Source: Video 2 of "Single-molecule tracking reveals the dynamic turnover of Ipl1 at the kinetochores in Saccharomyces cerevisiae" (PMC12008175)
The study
The authors label the yeast Aurora B kinase, Ipl1, sparsely enough to follow single molecules in living, dividing Saccharomyces cerevisiae, and compare its binding across mitotic stages and conditions.

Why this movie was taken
It shows the condition in which kinetochores are under tension. Diploid cells (pdr5Δ, CDC20-AID*) were treated with auxin to deplete Cdc20 and arrest them in metaphase with microtubules intact. Left panel: Ndc10-GFP (yellow), an inner kinetochore protein marking kinetochore position; it looks the same in the first and last frames, so it may be a still reference image. Middle: Ipl1-HaloTag labelled with the dye JF646 (magenta). Right: merge, with clock. Single focal plane, one frame every 200 ms with 50 ms exposure, so fast-diffusing molecules blur out and bound ones show as spots; the dye can bleach. Clock runs 0 to 35.80 s, played in real time. Scale bar 5 µm.

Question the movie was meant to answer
Where do single Ipl1 spots appear relative to the Ndc10 signal when kinetochores are under tension, and how long do they stay?

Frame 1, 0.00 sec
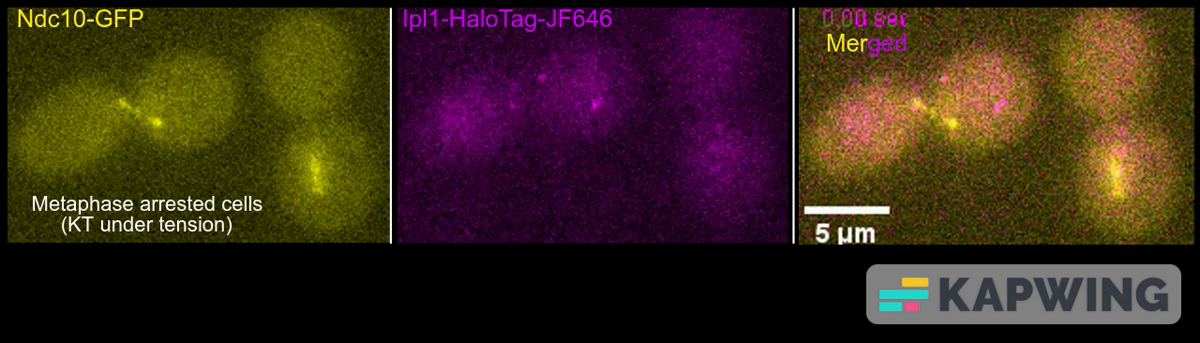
Each cell is held at metaphase: auxin has depleted Cdc20, so the APC/C cannot trigger securin destruction and sister chromatids stay joined while spindle microtubules pull their kinetochores apart. That pull is the tension in question. From other work, Ipl1, with Sli15, Bir1 and Nbl1, phosphorylates kinetochore proteins such as Dam1 so that low-tension attachments release (PMC3928436), and in Cdc20-depleted cells it mostly leaves centromeres and turns diffuse (PMC10445749). Tracking single molecules can show how often, and how long, it still binds.

Ndc10 fits the arrest. In one pair, two foci about 2.2 µm apart, joined by weaker signal, straddle the bud neck. Another body holds a bar about 2.5 µm long that points at the waist joining it to a body without visible Ndc10; arrested cells are large-budded, so these are probably one cell, here the bar cell and its partner. In other Cdc20-depleted cells the spindle crosses the neck and Ndc10 clusters fragment (PMC5365125), which could give such lines.

Most labelled Ipl1 is diffuse, consistent with mobile molecules. Two bright spots lie about 2 and 2.5 µm from Ndc10 in the cell with the brighter Ndc10 end, and a weaker one touches the dimmer end. Cell outlines in the Ipl1 image sit about 0.7 µm off those in the Ndc10 image, so overlap cannot be judged more finely than that.

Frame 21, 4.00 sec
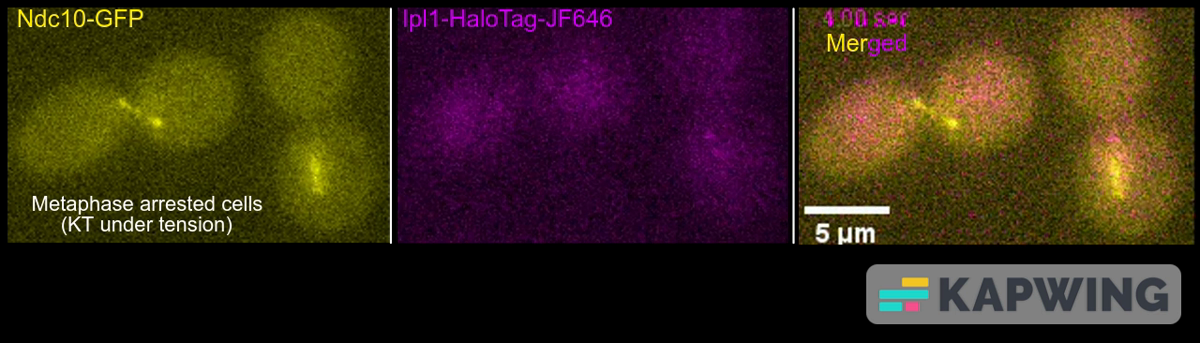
Ipl1 holds a few places for seconds while turning over faster near kinetochores. In the cell with the brighter Ndc10 end, the spot 2.5 µm from Ndc10 stays in place and bright from 0 to 2.4 s and is dark by 2.8 s, an abrupt loss that suits one molecule unbinding or bleaching; a separate spot nearly 2 µm away flashes at 2.4–2.6 s. The other bright spot, on the neck side of that cell and about 2 µm from Ndc10, flickers until 2.8 s. A weaker spot comes and goes within about 1 µm of the dimmer Ndc10 end until 3.2 s, so Ipl1 is probably also visiting that end of the spindle.

In the bar cell, a spot sits at the bar's neckward end from 1.6 to 2.8 s. Others lie 1–1.5 µm beyond it at 2.4–3.4 s and against its side at 3.0–3.6 s, and one is about 1 µm beyond at 4 s. Ipl1 can therefore probably dwell for about a second at or near kinetochores under tension, on the kinetochore, centromeric chromatin or spindle microtubules. The Ipl1 image is displaced about 0.7 µm toward the partner relative to Ndc10, so 'on' and 'just beyond' the bar cannot be told apart.

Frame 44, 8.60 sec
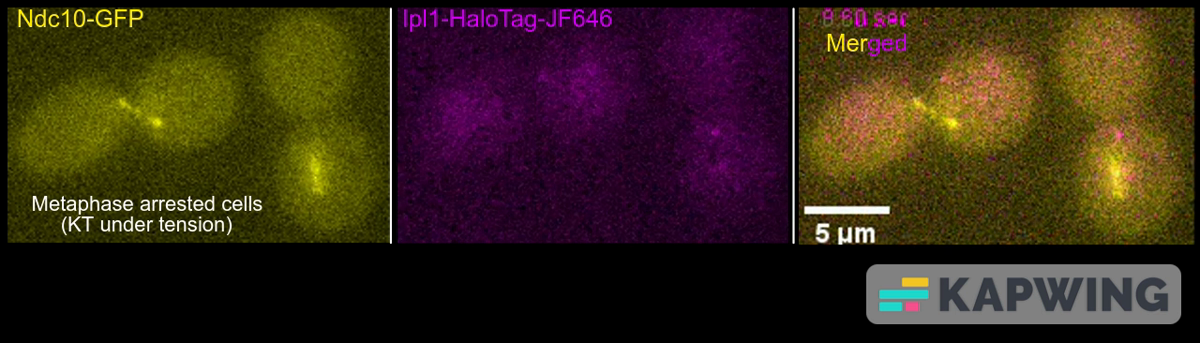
Ipl1 keeps returning to the region around the bar cell's kinetochores, and one stop falls on the Ndc10 bar. A compact spot lies about 1 µm beyond the bar's neckward end from 4.0 to 5.2 s, and a bright one appears about 0.7 µm away at 5.4 s. Weaker, scattered signal follows, while a spot near the middle of the bar is seen in most frames from 6.6 to 7.6 s, about a second. By 7.4–7.8 s a spot is again beyond the neckward end, and at 8.4–8.6 s one is near the first site. Several Ipl1 molecules may be binding briefly, though one molecule blinking or moving in and out of focus would look similar. Because Ndc10 is a still image displaced from the Ipl1 cell outlines by about 0.8 µm, the 1 µm offset is not evidence against kinetochore binding.

In the neck-spanning pair, the site on the neck side of the cell with the brighter Ndc10 end, about 2–2.5 µm from Ndc10, is occupied through most of 4.2–5.8 s, again with gaps at 6.2–8.0 s, and more faintly at 8.4–8.6 s. Ipl1 is therefore dwelling at or repeatedly rebinding one place away from visible kinetochores. No distinct spot persists on the pair's Ndc10 line, but sparse labelling makes absence weak evidence.

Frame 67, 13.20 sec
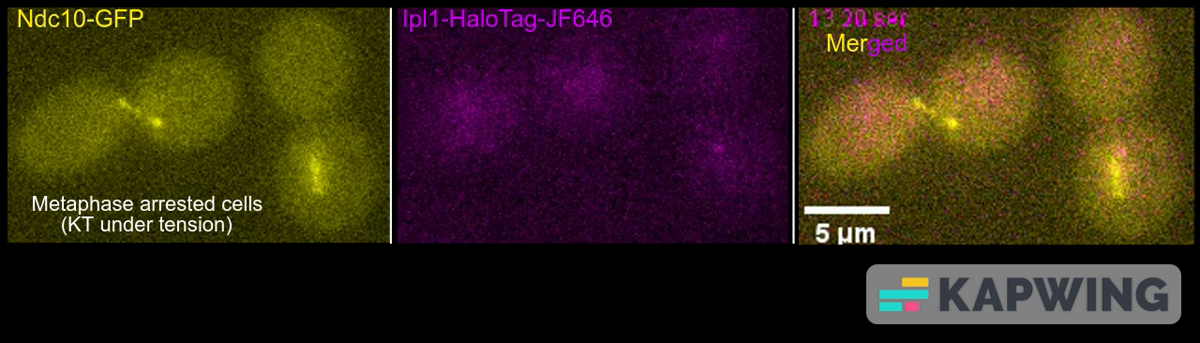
At least two Ipl1 molecules are probably bound at once near the bar cell's kinetochores, twice in this interval. At 9.2–9.6 s two spots lie about 0.7 µm apart, 1.2–1.7 µm beyond the bar's neckward end; only one is left at 10.0 s. Two more then sit side by side at 10.4–11.2 s, one about 0.5–1 µm to the side of that end, present since 10.0 s, and the other about 0.6–1.2 µm beyond it, so each stays for roughly a second. A single spot follows against the bar at 11.4–11.8 s, one is almost 2 µm out at 12.4 s, and one comes from beyond the end at 13.0 s to within 0.5 µm of it at 13.2 s.

These stops scatter over the bar and the region beyond it, consistent with short binding on kinetochores, nearby chromatin or spindle microtubules, though molecules carried on moving chromatin could contribute. In the partner, a spot holds its place from 9.2 to 10.2 s with one dark frame, away from visible Ndc10, so stays of about a second are not confined to kinetochores. In the neck-spanning pair, a flickering spot lies 2–3 µm from the dimmer Ndc10 end at 8.8–10.8 s, the neck-side site is dark after 9.0 s, and no lasting spot sits on Ndc10.

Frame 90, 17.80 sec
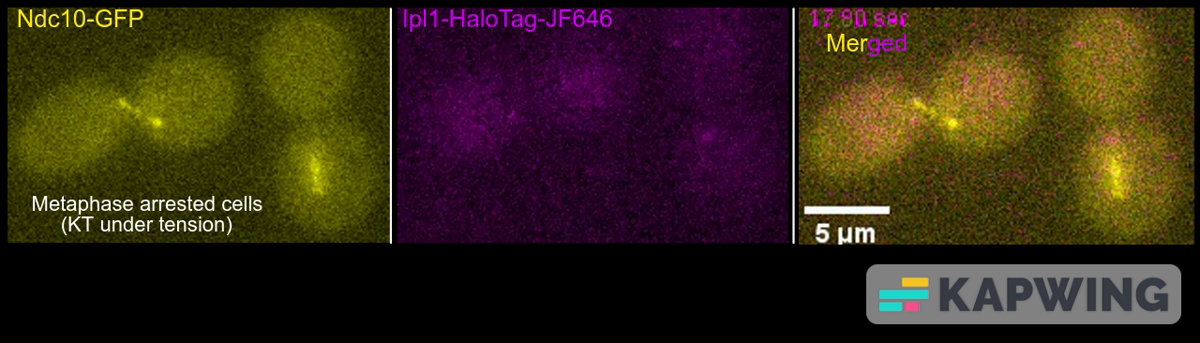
Ipl1 makes a clear stop near kinetochores in the neck-spanning pair. A spot appears about 1 µm from the dimmer Ndc10 end at 15.8 s and is seen in most frames to 17.8 s, drifting about 1 µm to within 0.5 µm of the Ndc10 line by 17.2 s. If it is one molecule, it has stayed bound for about 2 s, dark in only two frames, probably on moving chromatin or the spindle. The remaining offset is smaller than the mismatch between the two images, so kinetochore binding is neither shown nor excluded. A shorter visit near the same end lasts from 13.4 to 13.8 s.

In the bar cell, the visit at the neckward end continues to 13.6 s. Brief spots then lie 1 µm beyond it at 14.2 s, 2 µm beyond at 14.8 s and on the bar at 16.0 s, and from 17.2 s a steadier one sits 0.5–1 µm beyond the end. Away from Ndc10, the neck-side site in the cell with the brighter Ndc10 end is occupied again at 13.4–14.8 s, a spot 2 µm from that end lasts only from 16.8 to 17.2 s, and in the partner a spot recurs at one site from 16.6 s, more than 2 µm from where one sat at 9.4 s. Longer stays are therefore not unique to kinetochores.

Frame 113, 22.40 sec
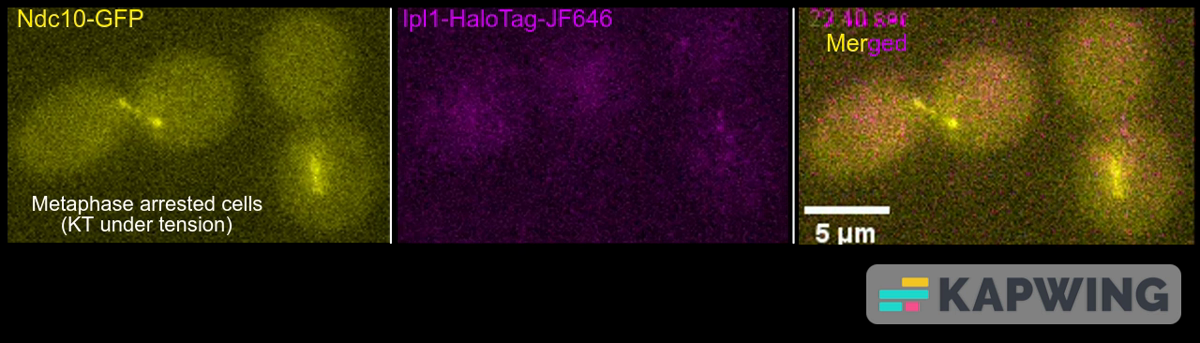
Ipl1 now stays longer just beyond the neckward end of the bar cell's Ndc10. A spot about 0.5–1 µm out at 17.8 s is followed by signal within about 1.3 µm of the end in nearly every frame to 19.8 s, dark only around 18.4 s, wandering about 0.7 µm. With its start at 17.2 s this is about 2.6 s if one molecule on moving chromatin, though exchange between molecules would look similar. Single-frame spots at 20.2, 20.6 and 21.0 s come next, then spots about 2 µm out at 21.4–22.4 s, at least two of them at 22.0 s. New signal after dark frames means that bleaching alone cannot explain the pattern, though blinking or focal movement could. Pericentromeric chromatin is a plausible binding site, but it is unlabelled.

In the neck-spanning pair, the spot near the dimmer Ndc10 end flashes at 18.4 s and 18.8–19.0 s, about 1.2 µm away, then disappears. From 21.0 s Ipl1 holds a place about 2 µm from that end, clear at 21.4–22.0 s, faint at 22.2 s and dark at 22.4 s, so this stay lasts at least a second. In the partner, the spot away from visible Ndc10 continues at the same site to about 19.4 s.

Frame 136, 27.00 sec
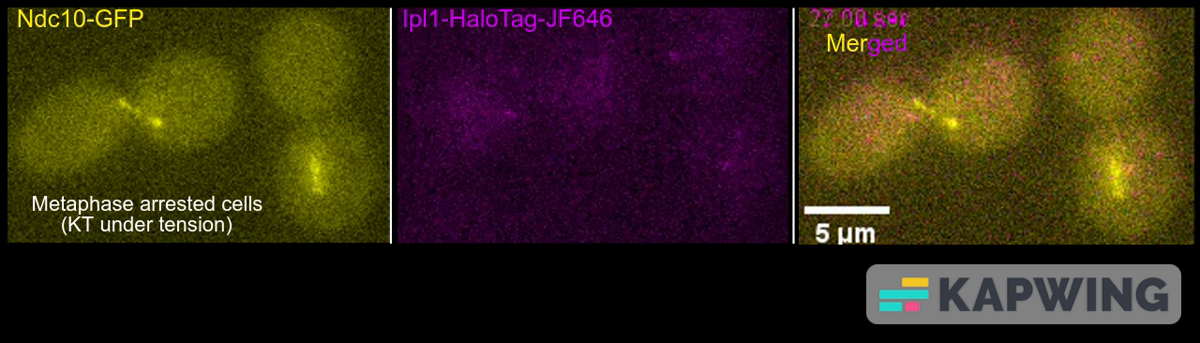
Ipl1 holds one place near the neck-spanning pair's dimmer Ndc10 end and then begins to wander. The spot about 2 µm from that end, dark at 22.4 s, is bright again from 22.8 to 23.8 s at the same position, so either one molecule blinked during a stay of nearly 3 s or a second bound the same site. After about a second of darkness, a spot lies 0.6–0.9 µm from that end at 25.0–25.2 s, one is 2 µm away again at 25.6 s, and from there it closes to within 0.6–1 µm by 26.6–27.0 s. Movement over a micrometre in a second would suit attachment to mobile chromatin or a moving spindle.

In the bar cell, a spot 1.5–2 µm beyond the neckward end lasts to 22.8 s, when another flashes beside the bar. Signal returns from 24.0 s, 1–1.5 µm beyond that end, and from 25.4 to 26.2 s two molecules are probably bound at once, 1–2 µm out and then closer together. Both are gone by 26.4 s, when a spot touches the bar's end for two frames; weaker signal lies beside the bar at 27.0 s. Their offset from the bar is partly image mismatch, so a kinetochore stop is not excluded. The partner's site is occupied at 23.6–25.0 s and intermittently from 26.0 to 27.0 s.

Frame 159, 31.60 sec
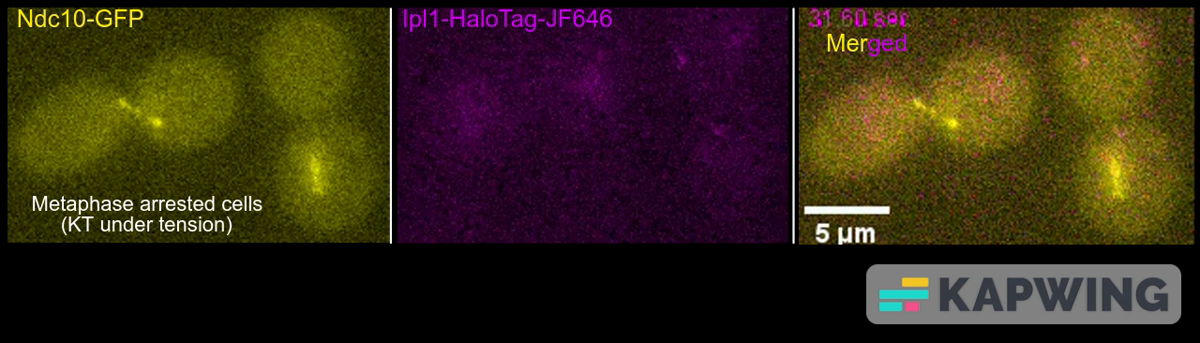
Ipl1 near the neck-spanning pair moves out and back, ending at the dimmer Ndc10 end. The spot seen within 1 µm of that end at 27.0 s is about 1.6 µm away, and very bright, at 27.6–28.0 s, then returns to 0.7 µm by 28.4 s; at 28.6 s blurred signal coincides with the end. That signal is weaker at 28.8 s, dark at 29.0 s, faint at 29.2 s, and no clear spot follows. If this is one molecule, it has been bound for about 3 s since 25.6 s, probably carried on chromatin or a moving spindle. The overlap itself is broad, lasts only about half a second, and rests on a still Ndc10 image that is displaced by about a micrometre, so it does not show a stable kinetochore stop.

In the bar cell, faint signal beside the bar persists to 28.0 s while another spot flickers 1.6–2.3 µm beyond the neckward end at 26.8–28.0 s. A spot then moves in from about 2 µm beyond that end at 28.6 s to 0.7 µm at 29.8–30.0 s, and from 30.4 to 31.6 s signal stays 1–1.6 µm beyond it in nearly every frame. The partner's site is bright at 27.8–28.2 s, mostly dark to 30.4 s, then occupied in every frame from 30.6 s, so that site supports stays of at least a second.

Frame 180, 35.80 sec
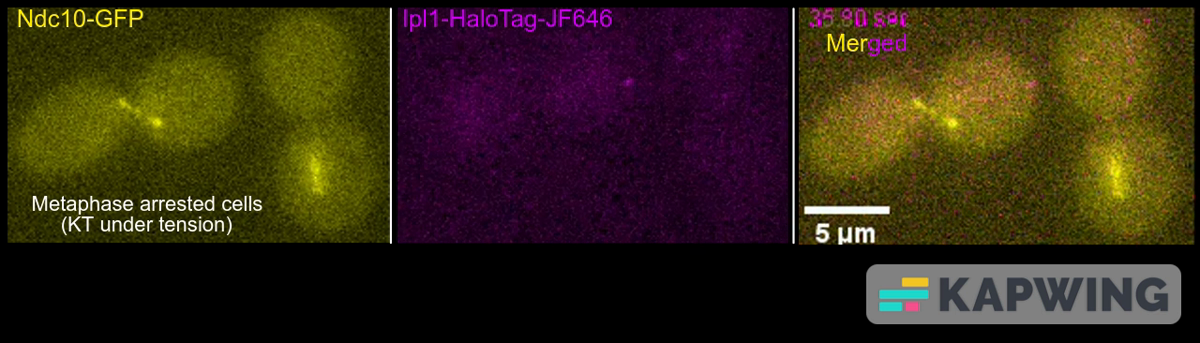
Ipl1 makes one of its longest occupations near the bar cell's kinetochores. Signal 1–1.8 µm beyond the neckward end has been present in most frames since about 30.4 s; it is weak or dark near 31.8 and 32.4 s, shows two neighbouring spots at 32.0 s, is brightest at 33.4–33.6 s, sits slightly farther out at 34.2–34.4 s, and is gone at 34.6 s. Its last run, from 33.0 to 34.4 s, could be one molecule; the whole 4 s more probably includes exchange. Small shifts would suit attachment to moving chromatin, and its loss could be unbinding, bleaching or defocus.

In the neck-spanning pair, no clear spot returns to Ndc10. A spot that appears at 34.6 s and keeps its place to 35.8 s lies at the cell edge, about 5 µm from Ndc10, so it is probably not kinetochore-bound and may be nonspecific dye. The partner's site, away from Ndc10, stays occupied through 33.8 s apart from 32.2–32.4 s and is lit again at 34.6–35.0 s, so stays as long as those near kinetochores occur without visible Ndc10.

Overall, Ipl1 still visits the kinetochore region under tension, mostly for about a second and sometimes for two to three. Whether tension shortens those visits needs the comparison without tension.

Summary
Auxin-driven Cdc20 loss holds these cells in metaphase, so spindle pull should keep sister kinetochores under tension. From other work, Ipl1 promotes release of low-tension attachments, and mostly leaves centromeres in Cdc20-depleted cells (PMC10445749). Here most labelled Ipl1 is likewise diffuse, and that haze loses more than half its signal by 35.8 s, probably through bleaching. Against it, Ipl1 spots come and go within seconds. In the bar cell they recur on the Ndc10 bar (1.6–2.8, 6.6–7.6, 11.4–11.8 s) and, more often, up to about 2 µm beyond its neckward end (9.2–9.6, 17.2–19.8, 25.4–26.2, 30.4–34.4 s). In the neck-spanning pair, Ipl1 stops near the dimmer Ndc10 end at 15.8–17.8 s, holds a site 2 µm from it at 21.0–23.8 s, and wanders at 25.6–28.6 s until blurred signal overlaps that end. Equally long stays occur far from visible Ndc10. Spots that appear after dark intervals are not explained by bleaching alone, and suggest repeated binding, though blinking or refocusing remains possible.

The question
Partly. Under tension, Ipl1 spots appear in the kinetochore region, but whether they sit on kinetochores is not resolved. Ndc10 is one still image, and cell outlines in the Ipl1 channel are displaced from it by about 0.7 µm at the start and about 1 µm at the end, so offsets of that size carry no meaning. Among visits seen in at least three frames anywhere in these cells, the median apparent stay is about 1 s; few reach 2 s and the longest about 3 s (0–2.6, 21.0–23.8 and 25.6–28.4 s). These are apparent times, because molecules may exchange, bleach or leave focus. Few cells and no low-tension comparison mean that the movie cannot show whether tension changes binding.

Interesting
First, the bar cell's spots cluster toward the bud neck. As displayed, about two thirds lie beyond that end of the bar; aligning the cell outlines reduces this to about one third, so much of the pattern is image mismatch. The rest may mean that the spindle moved after the Ndc10 image: in other Cdc20-depleted cells spindles repeatedly cross the neck (PMC5365125). Confidence in the mismatch is high, in spindle movement low. Image Ndc10 and a spindle-pole marker live with Ipl1.

Second, the pair's Ipl1 spot stays within about 0.2 µm at 21.0–23.8 s, but wanders over more than 1 µm at 25.6–28.6 s. One molecule may be riding on chromatin that is first still and then moves, or different molecules may bind different sites. Confidence is moderate in the motion, low in its cause. Track Ipl1 with a labelled centromere, and test mutants lacking Bub1-phosphorylated H2A or Sli15 microtubule binding.

Third, the partner, probably the other half of the bar cell, has a spot that recurs near one place, drifting by about 1 µm (16.6–19.4, 23.6–25.0, 27.8–28.2, 30.6–33.8, 34.6–35.0 s), away from visible Ndc10. A spot at 9.2–10.2 s lies more than 2 µm from it and is a different site. The recurring spot could be Ipl1 on chromatin that has crossed the neck, or nonspecific dye. Recurrence is fairly certain, identity is not. Compare untagged cells with dye, HaloTag alone and z-stacks.

